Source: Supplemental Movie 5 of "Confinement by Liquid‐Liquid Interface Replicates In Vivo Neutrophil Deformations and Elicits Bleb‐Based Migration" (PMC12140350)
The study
The authors build collagen-coated microchannels on glass, lower than a cell is tall and bounded by a soft, deformable oil-media interface. Cells loaded at one end migrate towards a chemoattractant (fMLP) at the other. The first cells to enter, which meet the interface in front of them, are called pioneers; those following are called trailing cells.

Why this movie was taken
It shows actin in a trailing cell, for comparison with pioneers. The cell is a human PLB-985 cell differentiated with DMSO into a neutrophil-like cell and stably expressing LifeAct-mRuby, which labels F-actin. It is in a 30 µm wide channel; no inhibitor is mentioned. Single panel, spinning-disk confocal, apparently false-coloured by intensity (dark blue low, yellow high; inferred from the frames). The printed clock runs from 0 to 179 s, about 1 s per frame. Scale bar 10 µm.

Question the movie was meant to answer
What kind of protrusions does a trailing cell make, and how is F-actin distributed in them over time?

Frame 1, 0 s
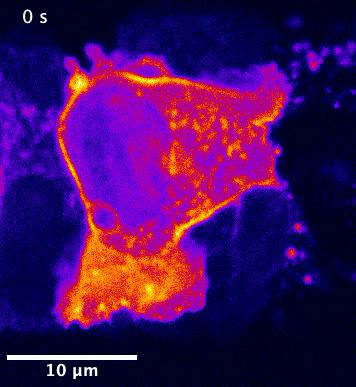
The cell is a neutrophil-like PLB-985 cell squeezed thinner than its natural height, so it crawls between a collagen-coated floor and a soft oil interface. Neutrophils move by coupling two actin systems. In other work, Arp2/3-branched networks push flat lamellipodia outward at the front, while a myosin-II-contracted cortex squeezes the sides and rear. If pressure parts membrane from cortex, a bleb forms, initially poor in F-actin. LifeAct-mRuby shows many filaments but perhaps not all: in related HL-60 cells a Lifeact probe does not accumulate in thin pseudopod sheets (PMC5614560), so a dim protrusion is not automatically a bleb. The movie asks which protrusions a trailing cell uses, given that a pioneer has already met the interface ahead of it.

At the start the cell has no single front. One broad, ragged-edged lobe is filled with dense F-actin, including brighter foci, and has a dimmer margin, which fits a lamellipodial sheet. A second arm holds scattered actin puncta and ends in a blunt, uneven edge. Smooth, concave borders carry a thin, strong cortex, probably under tension. Faintly outlined bodies press against these borders and behind the nucleus, probably neighbouring cells with little reporter, so contact may shape this cell. Outside its cortex sit small knobs and a dim, actin-rimmed pocket, possibly blebs. The large LifeAct-poor region is probably the nucleus, and the actin-ringed sphere beside it may be a macropinosome. One frame cannot show which lobe is advancing.

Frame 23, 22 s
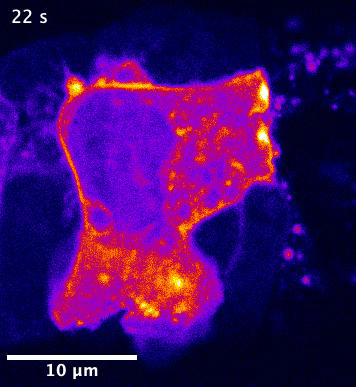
The cell is still contesting two fronts, but the actin-dense lobe is now gaining. Within 4-7 s F-actin gathers into an angular band just behind the notch in that lobe's edge. One flank then pushes past the band as a dim, rounded margin, advancing 2-3 µm by 22 s, while the other flank barely moves, so the notch deepens. This gradual advance, about 0.1 µm/s, favours a thin polymerising lamellipodial sheet over a rapidly inflating bleb, though the low F-actin signal leaves a bleb possible. Dense actin behind it thins and the band shrinks, suggesting network turnover.

The opposing arm stalls. Its dim corner flap withdraws 1-2 µm and two intense actin foci build at the flattened tip, probably compacted by contraction or retrograde flow. The knobs beside the nucleus shrink by about 15 s, one ending as a bright spot on the cortex, which supports bleb retraction. The nucleus stays put, so the body has not yet committed.

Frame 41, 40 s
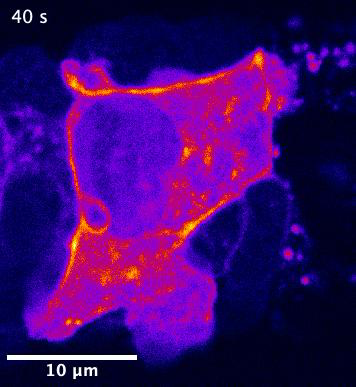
The cell reopens its stalled front, so the earlier reading that the actin-dense lobe was winning needs correcting. At the opposing arm's tip, the lower actin focus disperses by 28-31 s, while the upper one thins into a line. Beyond that line a dim flap grows from about 28 s, reaching roughly 2 µm by 40 s. The F-actin line left behind resembles the old cortex behind a bleb, but the slow growth, uneven edge and internal actin also fit a new sheet, so the flap may be a hybrid.

A low, actin-poor bulge also lifts outside the cortex between nucleus and arm, a stronger bleb candidate. One knob beside the nucleus regrows from its bright spot.

In the dense lobe, the main focus peaks near 28 s and then fades, probably through disassembly. Its formerly quiet flank now extends nearly 2 µm, while its rival flattens and gains edge actin. The nucleus shifts only about 0.5 µm towards the arm, too little to show commitment.

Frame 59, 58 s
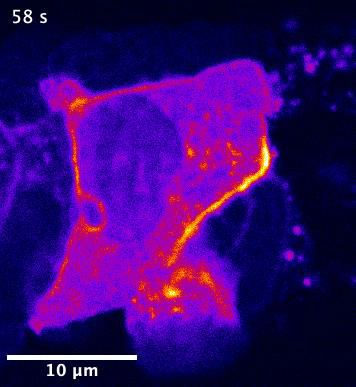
The cell now redirects its F-actin into the lobe flank that had flattened, reversing the last note's gain: the other flank withdraws to a narrow point by 58 s. From 46 s a new actin focus forms at the base of the favoured flank while the older central one fades, suggesting local assembly rather than transport of one cluster. By 55-58 s it joins an arc along the side, which has widened about 2 µm. Beyond this network the actin-poor margin deepens, partly because F-actin clears from it. Its far edge gains perhaps 1 µm and its signal fades gradually outward, which fits a thinning sheet better than a dome, though a bleb-like protrusion remains possible.

From 49 s, F-actin builds strongly along the concave border joining this lobe to the opposing arm, probably a myosin-contracted cable. The arm's flap holds until about 50 s and then withdraws 1.5-2 µm, and its tip focus disappears. The corner rounds into a smooth, LifeAct-poor dome but bulges outward only about 0.5 µm, so it reshapes more than it inflates. Pressure against weakened cortex could do this, as could loss of the network that kept the corner angular. The nucleus barely moves, so commitment remains unproven.

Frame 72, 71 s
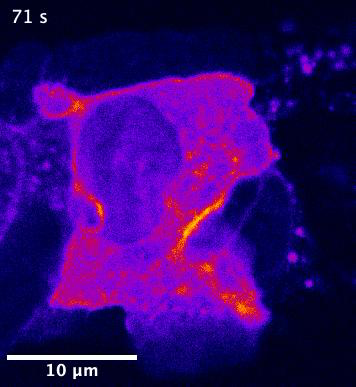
The cell shifts its actin-dense lobe sideways, and the favoured flank now clearly wins over its rival. The F-actin arc there straightens into a band, and by 67-71 s its actin concentrates in the flank's corner, which advances about 2.5 µm at roughly 0.2 µm/s. Actin building up with the moving edge favours polymerisation-driven extension, while the older central focus fades. From about 60 s a dim flap also spreads from this flank over 2 µm into the pocket between the fronts, overlapping the faint neighbour there, so the lobe widens on two sides. The opposite flank retracts 2-3 µm into a blunt corner, probably pulled in by contraction.

At the arm, the LifeAct-poor dome gains an F-actin rim and recedes 1-2 µm, as a bleb does when its cortex reassembles and contracts. Just beside it, the strong cable dims from 64 s and a low, rounded bulge appears by 69-71 s, probably where weakened cortex yields to pressure. Thus both protrusion types may coexist.

The actin-ringed sphere loses signal on its outer side, leaving an inner crescent, so a cortical pocket open to the outside now seems likelier than a sealed macropinosome. The nucleus stays put.

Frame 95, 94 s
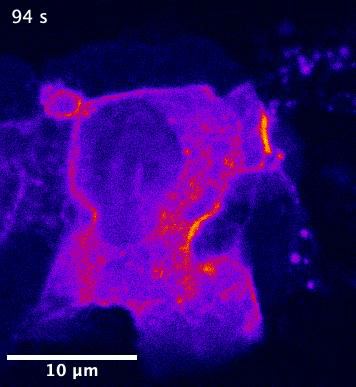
The cell tightens its arm and then reopens it, while its lobe keeps reworking its network. At the arm, the older dome recedes by about 3 µm. The neighbouring bulge, weakly edged at 71 s, gains a rim by 75 s and strong F-actin by 79-82 s, continuous with the cable. This fits a bleb rebuilding its cortex. A small knob emerges at its corner with dense actin at its base, then loses that actin by 90 s to become a dim, pointed flap. The distal cable fades, and a short, intense actin line forms along the arm's end by 94 s, probably a local contractile patch. From about 88 s a smooth, dim margin spreads outside that end, reaching over 1 µm by 94 s, so the arm protrudes beyond its own contractile line.

The lobe's flap into the pocket reaches about 4 µm by 76-79 s, then draws back by 86 s, so that protrusion was brief. Elsewhere in the lobe the corner focus disperses, and network fills about 1 µm of the dim margin while its far edge hardly advances, favouring a sheet. The opposite flank's actin draws inward from about 86 s, leaving a dim, outlined fringe outside it, either thinned membrane of this cell or part of a neighbour. The crescent beside the nucleus flattens into cortex, further supporting a pocket. The nucleus stays put.

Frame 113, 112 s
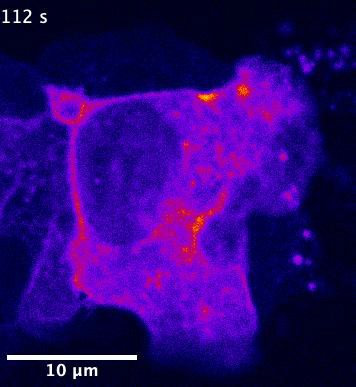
The cell now makes the arm its most active front, with the dim margin that began outside the intense F-actin line growing into a broad protrusion. It spreads about 1 µm farther by 103 s, then over the edge of the faint neighbour in the pocket, while the upper corner pushes out about 2 µm between 106 and 112 s. From its start it has advanced about 3 µm in 24 s, a gradual 0.1-0.15 µm/s. The line tilts, breaks into foci and largely disperses by 112 s, as the old cortex does behind a bleb. F-actin network then enters the upper part, but the lower part stays smooth, evenly dim and without a rim. A bleb-like start later taken over by polymerisation is possible, but the slow, steady spread fits a thin sheet at least as well, since LifeAct can miss thin pseudopods. Two actin puncta, lying in line with beads along the neighbour's edge, barely move as the margin surrounds them, so they may be anchored to the substrate or to that neighbour.

The lobe's network spreads farther into its dim margin, with little edge gain. At its opposite flank, actin condenses into a smooth cortical border, leaving a thin-rimmed, dim flap outside. The flap is now about as dim as the neighbour behind the nucleus, so it may be a neighbour's process or a remnant being shed. The nucleus stays put.

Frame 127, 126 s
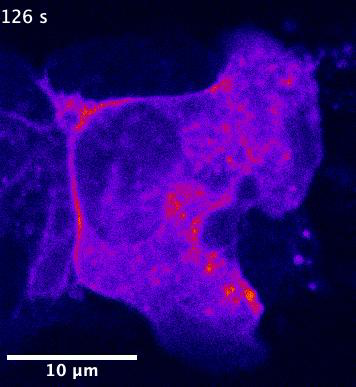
The cell now invests in its arm as a polymerising front while the lobe turns more contractile. The arm's end toward the upper corner advances another 2 µm or so, steadily at about 0.15 µm/s, with mottled F-actin close behind its dim edge. That pace and actin content favour a lamellipodial sheet. The arm's outer margin hardly moves. From 119 to 124 s an actin line borders its dim zone, then breaks up by 126 s as network spreads outward and the edge gains a rim, so the dim part seems to be acquiring cortex or network.

The cable's bright focus fades by 121 s while another forms at the arm's base, probably where tension concentrates. In the lobe, network thins from the margin, whose far edge draws back up to 1 µm, intense foci build at one corner from 121 s, and the pocket between the two fronts recedes inward, suggesting contraction.

At the opposite flank the outer flap shrinks. Beside the nucleus the ringed knob draws in, trailing one short strand that may be a retraction fibre, while the longer line meeting it is the border of a dim neighbouring cell. The nucleus still stays put.

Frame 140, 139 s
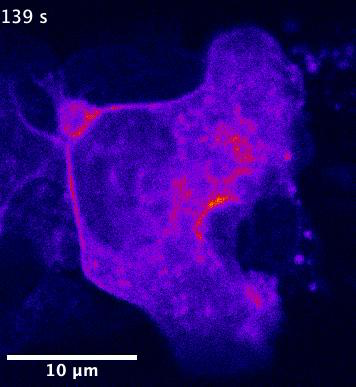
The cell swings both fronts instead of extending them straight ahead, and the arm's polymerising advance proves short-lived. From about 132 s the arm's outer side dims and withdraws 1-2 µm, leaving only faint signal, so thinning may contribute. Two actin puncta hold position as the margin passes them, so they are anchored to something other than this cell's edge, either substrate or the neighbour. The focus at the arm's base fades by 132 s, and the tip then swells sideways about 1.5 µm into a smooth dome with diffuse, less mottled LifeAct. Pressure against weakened cortex is possible, though network loss alone could smooth it.

F-actin condenses inside the arm and, from 135 s, intensely along the pocket between fronts, probably by contraction. But the lobe's corner foci disperse into a fading line as a ragged, actin-containing margin extends over 1 µm beyond, so I overstated that corner's contractility last time.

Away from the fronts, the ringed knob compacts, one outer flap vanishes and the cortex straightens, resembling a consolidating rear. The nucleus hardly moves.

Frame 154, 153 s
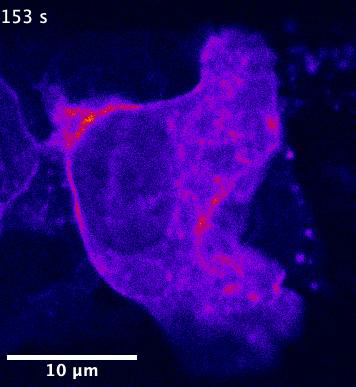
The cell is pulling in its arm and extending its lobe, while its rear cortex first tightens. The arm's outer side withdraws about 2 µm near its tip, in stages, and gains a thin F-actin rim and a focus. A punctum the margin has passed stays outside, nearly in place, again suggesting that it is anchored elsewhere. The smooth dome at the tip refills with mottled F-actin and an uneven edge, consistent with cortex or network rebuilding.

The F-actin line along the pocket straightens, stretches toward the lobe, then fades after 148 s. Actin foci appear there as the lobe's flank pushes nearly 3 µm into the pocket from about 145 s and its corner advances nearly 2 µm. Local assembly is likelier than contraction alone. At that corner the edge splits around a notch holding an F-actin focus: the pocket side fills with foci, while the outer side swells into a smooth, rounded, dimmer bulge, a bleb candidate but also compatible with a thin sheet. The lobe's far margin stays dim and hardly advances.

Beside the nucleus, the ringed knob collapses into a dense actin wedge, probably contractile, and a low dome just begins to lift beside it after 150 s. A rounded, rimmed body behind the knob is probably a neighbouring cell, so some earlier "flaps" may not have been this cell's. The nucleus stays put.

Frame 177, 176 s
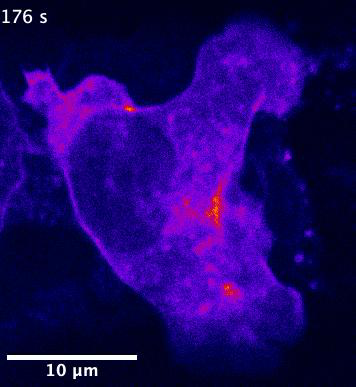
The cell redirects its arm, carries its lobe deeper into the pocket between them and reopens its rear. F-actin foci in the arm's tip peak near 161 s and fade. From about 160 s a knob containing F-actin pushes out at the corner and broadens about 2 µm by 176 s. Its pace, actin content and uneven edge favour a polymerising sheet. Below it, the arm's outer side withdraws over 2 µm behind a sharpening actin border, probably contractile.

In the lobe, clustered foci peak near 164 s, then condense or disassemble to one main focus. Its flank keeps moving into the pocket, advancing over 2 µm from about 157 to 169 s. The part nearest the lobe's corner then withdraws about 1 µm by 176 s, so the gain shifts toward the arm. The old border remains inside and brightens, unlike the dispersing cortex of a mature bleb, so contraction or local assembly is likelier. The corner's smooth bulge holds its size, stays dim and shows a faint actin edge by 173 s, which fits a bleb acquiring cortex.

Last note's tightening rear was temporary: the wedge disperses as a smooth dome lifts over 2 µm off a persisting cortical line by 169 s and then stops. Its shape and the cortex left beneath it are bleb-like, but it rises only about 0.1 µm/s and holds F-actin as it grows, so a slow, actin-containing bulge is also possible. By 176 s an actin focus marks its neck. A spiky, actin-containing knob extends beside it. The nucleus stays put.

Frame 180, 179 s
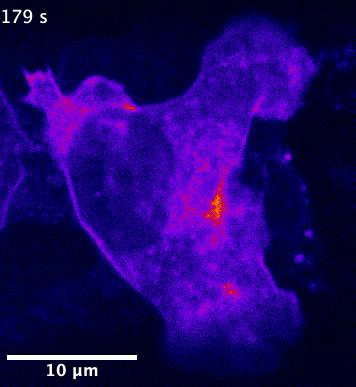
The cell is still steering its arm at the end of the movie, while the lobe gives back some of its gain in the pocket. The arm's tip advances about 1 µm at its actin-rich corner, roughly 0.3 µm/s. F-actin moves out with that edge, again favouring polymerisation. Its distal border also spreads slightly as a dimmer margin beyond an inner actin arc, so a sheet or a bleb is possible there. The arm's opposite side draws in slightly, so the tip pivots.

The lobe's new flank withdraws up to 0.5 µm and straightens while the bright old border persists, supporting local contraction. The main lobe focus fades. At the rear, the dome, no longer growing, dims inside a clearer actin rim, consistent with a bleb rebuilding its cortex.

Over the movie, this trailing cell mostly makes F-actin-containing, sheet-like protrusions, with intermittent bleb-like ones. Its nucleus barely moves, so no front wins.

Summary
Neutrophils extend their fronts by polymerising branched actin, while myosin contracts the cortex at the sides and rear (known from other work). This confined cell probably ran both systems at once without settling on one front. At 0 s it had an F-actin-dense lobe and a punctate arm. By 58 s the lobe's network had moved to one flank, with a dim margin beyond it, while a strong actin cable bordered the pocket between the fronts. From about 60 to 79 s a dim flap spread from the lobe into that pocket and then drew back. From about 88 to 126 s the arm reopened, first as a smooth, dim margin and then filling with F-actin. By 139 s its tip had swung sideways into a smooth dome, which refilled with network by 153 s. From about 145 to 169 s the lobe pushed into the pocket, and its outer corner swelled into a dim bulge. At the rear, a bleb-like dome rose from about 150 to 169 s and then stopped. The presumed nucleus moved only about 2 µm at most, although nuclei can lag behind a chosen front. Total signal halves during the movie and puncta outside the cell fade similarly, so bleaching is likely and limits comparison of early and late actin levels.

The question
Partly answered. This cell makes mostly broad protrusions that advance at roughly 0.1–0.3 µm/s, many with mottled F-actin and uneven edges (0 s; the arm at 112–126 s; its tip at 176–179 s), favouring lamellipodial sheets. This agrees with the authors' caption, which calls them sheet-like. Smooth domes that later gain an F-actin rim are bleb candidates (arm at 58–82 s; lobe corner and rear at 150–179 s), but they are fewer and the later ones rise slowly. F-actin shifts between foci, networks and border cables within 10–20 s. In the authors' companion movie, a pioneer cell keeps its densest F-actin at the rear and throws out smooth, dim domes of 2.5–4 µm within 4–10 s, so the contrast is in both actin placement and speed, for one cell each. LifeAct alone cannot separate membrane from cortex, and it does not accumulate in thin pseudopods of related HL-60 cells (PMC5614560), so dimness does not prove a bleb. The gradient direction is not shown in this movie.

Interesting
1. The lobe's dim margin reaches about 4 µm beyond its network by 58 s, fades gradually outward and persists to 179 s without a clear rim. In other cells, bleb expansion stops after about 10–30 s and a cortex then reforms inside (PMC4632591), so a very thin sheet, or one partly outside the focal plane, is likelier. Persistence: confident; identity: moderate. Test with a membrane marker, z-stacks and Arp2/3 inhibition.

2. Faintly outlined bodies border the cell throughout: in the pocket, along the concave cortex between nucleus and arm, and behind the nucleus. They are probably neighbouring cells with little reporter. The cell's concave borders follow them, and both the lobe's flap and the arm's dim margin spread over the one in the pocket. They may split the front and prolong the competition. Presence: confident; effect: guess. Test with brightfield or membrane dye, comparing isolated cells.

3. LifeAct-positive puncta outside the cell stay nearly in place, drifting by less than about 1 µm, even as the arm's margin surrounds and then leaves two of them (about 88–153 s). Several lie along the outer edge of the pocket neighbour, so they may be beads on that cell's edge or adhesion-anchored remnants. Origin: low confidence. Test with integrin and membrane labels, blocking adhesion, and imaging the channel before cells enter.

